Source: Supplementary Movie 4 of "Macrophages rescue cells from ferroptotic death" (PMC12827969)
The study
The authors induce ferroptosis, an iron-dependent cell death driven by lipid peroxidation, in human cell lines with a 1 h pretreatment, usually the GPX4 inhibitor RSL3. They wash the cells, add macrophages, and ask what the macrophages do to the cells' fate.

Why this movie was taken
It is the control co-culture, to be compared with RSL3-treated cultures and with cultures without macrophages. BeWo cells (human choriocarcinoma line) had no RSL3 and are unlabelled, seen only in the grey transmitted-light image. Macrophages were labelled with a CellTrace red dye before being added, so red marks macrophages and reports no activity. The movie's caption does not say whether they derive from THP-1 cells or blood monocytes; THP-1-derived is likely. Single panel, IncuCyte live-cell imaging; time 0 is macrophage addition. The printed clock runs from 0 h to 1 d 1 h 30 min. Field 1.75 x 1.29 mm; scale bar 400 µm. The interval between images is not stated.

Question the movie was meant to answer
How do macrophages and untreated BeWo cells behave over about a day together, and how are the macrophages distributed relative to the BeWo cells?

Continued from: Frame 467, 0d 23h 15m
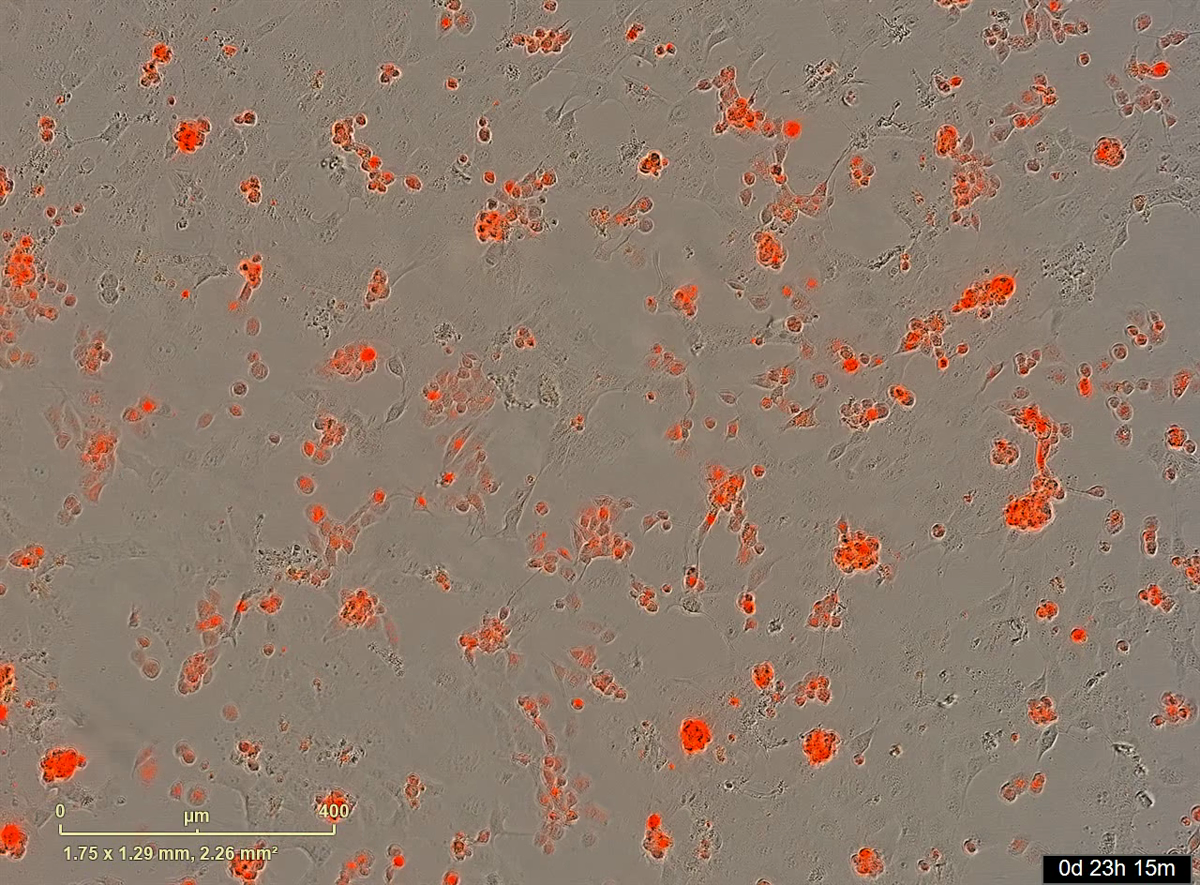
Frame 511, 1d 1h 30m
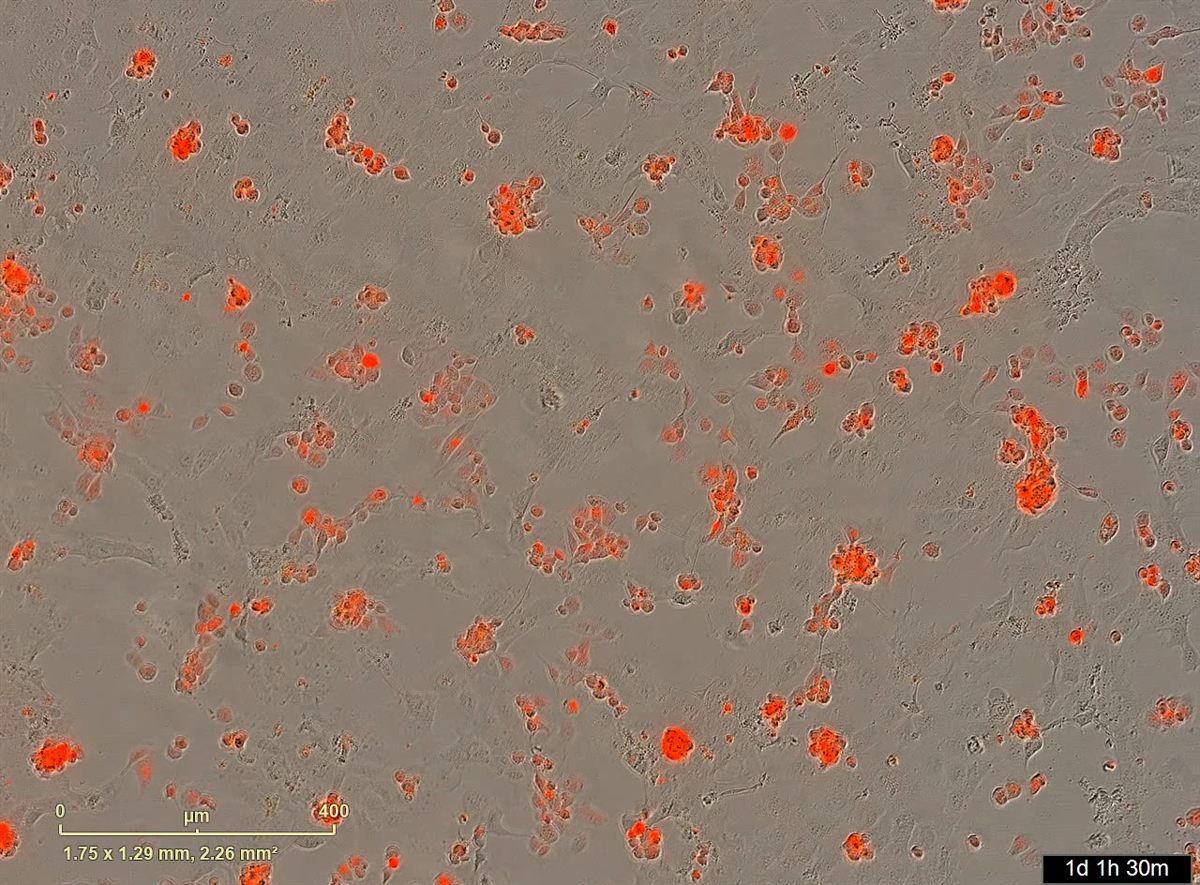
The macrophages are still drawing their groups together. At right, the two linked aggregates moved closer as the stretched cells between them shortened and thickened, the lower one shifting about 30 µm. The upper-left-centre group rounded up too, drawing in the looser cells beside it. The rosette's link to the knot below is now a bridge of CellTrace-labelled cells, so the balance I described there is tipping toward merger.

A granular BeWo patch appeared beside that bridge by 1 d 0 h, next to macrophages already present. Elsewhere, damaged BeWo material left abruptly. A crescent of granules reaching the edge of the pale mid-field macrophage group vanished between 23 h 15 min and 1 d 0 h, while a separate compact patch beside it stayed in place. A left-side patch lost most of its granules in the same interval, when a refractile mass lay about 75 µm away, close to a macrophage clump, and was gone at the next time point; thin remnants stayed behind. Loss that sudden suggests detachment, with the mass perhaps the freed material, more than gradual uptake. The retracted BeWo edge at upper right is now a thick band bordering bare substrate.

After a day, macrophages form scattered aggregates over a still largely flat BeWo layer with gaps and patchy damage; the movie alone cannot assign that damage to them.

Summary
Two adherent cell types share one surface here: a thin, flat BeWo layer, and macrophages that must find a footing on or between those cells. At 0 h the macrophages were round and scattered singly, in chains and in loose clusters. By 3 h 45 min a minority had spread, probably through integrin adhesion and actin protrusion. From about 7 h 30 min their cohesion increasingly shaped the culture: strings shortened and clumps merged, although some strings and spread cells persisted. At lower right, a string drew into a rosette about 80 µm across by 18 h, linked to a knot that stayed nearly in place. Groups larger than 1500 µm² held about 19% of the labelled macrophage area at 0 h and about 56% at 1 d 1 h 30 min, with macrophage-poor gaps between them. Crawling, contraction and weak anchorage probably all contributed.

Most BeWo cells stayed flat, without a field-wide wave of swelling. Local granular breakdown nevertheless appeared by 3 h 45 min, included one ballooned cell that collapsed by 12 h, and became more widespread by 23 h 15 min. From about 18 h a BeWo sheet at upper right drew back and a hole opened near it, leaving bare substrate.

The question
The movie answers this partly. It shows clearly how the macrophages are distributed: 0 h shows dispersed cells, 7 h 30 min and 13 h 30 min show clumping, and 19 h 30 min and 1 d 1 h 30 min show separate aggregates over or among a mostly flat BeWo layer. The macrophages neither cover the BeWo cells evenly nor converge on them field-wide. Some aggregates lie beside granular BeWo material, and at a few sites macrophages met debris that then dwindled (17 h 15 min to 22 h 30 min), but other damaged sites have few macrophages nearby.

Whether macrophages injure, protect or clear BeWo cells remains open. Engulfment is not resolved and no marker reports death. In the paper's macrophage-free control (Supplementary Movie 3), BeWo islands spread from roughly 39% to 56% of the field, yet granular patches and a vacuolated, rounded cell also appeared. Some damage therefore needs no macrophages; the retracting sheet here contrasts with that net spreading, but these are single fields with different starting layers.

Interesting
Macrophages aggregate without induced ferroptosis, and more strongly here than in the RSL3 co-culture (Supplementary Movie 7), where groups above the same size held only about 22% of labelled area at the end. Self-adhesion may outcompete their grip on living BeWo cells, while dying cells or debris may hold macrophages apart. I am confident of the clustering (0 h to 1 d 1 h 30 min), but not of the cause. Beta-2 integrins such as LFA-1 and their ICAM ligands mediate leukocyte self-adhesion (PMC10886500), so blocking them, and culturing macrophages alone, with BeWo cells or with BeWo-conditioned medium, would test it.

Untreated BeWo cells break down in patches (3 h 45 min onward), only sometimes beside macrophages. This could be culture turnover, macrophage-induced damage or another form of death. I am fairly sure of the damage, unsure of its type. A membrane-impermeant death dye, caspase and lipid-peroxidation reporters, ferrostatin-1 and replicate macrophage-free wells would separate these; a pH-sensitive label on BeWo cells would reveal uptake.

Long, wrinkled bands stand out in the late BeWo layer, notably at upper right beside granular material and at left (1 d 1 h 30 min). The upper-right band is the thickened edge of a sheet that drew back well over 100 µm from 18 h; the left band, which also borders bare ground, is probably similar. I am confident of the retraction, not of whether contraction, lost adhesion or death started it. Membrane, nuclear and E-cadherin labelling, with myosin inhibition, would distinguish these.

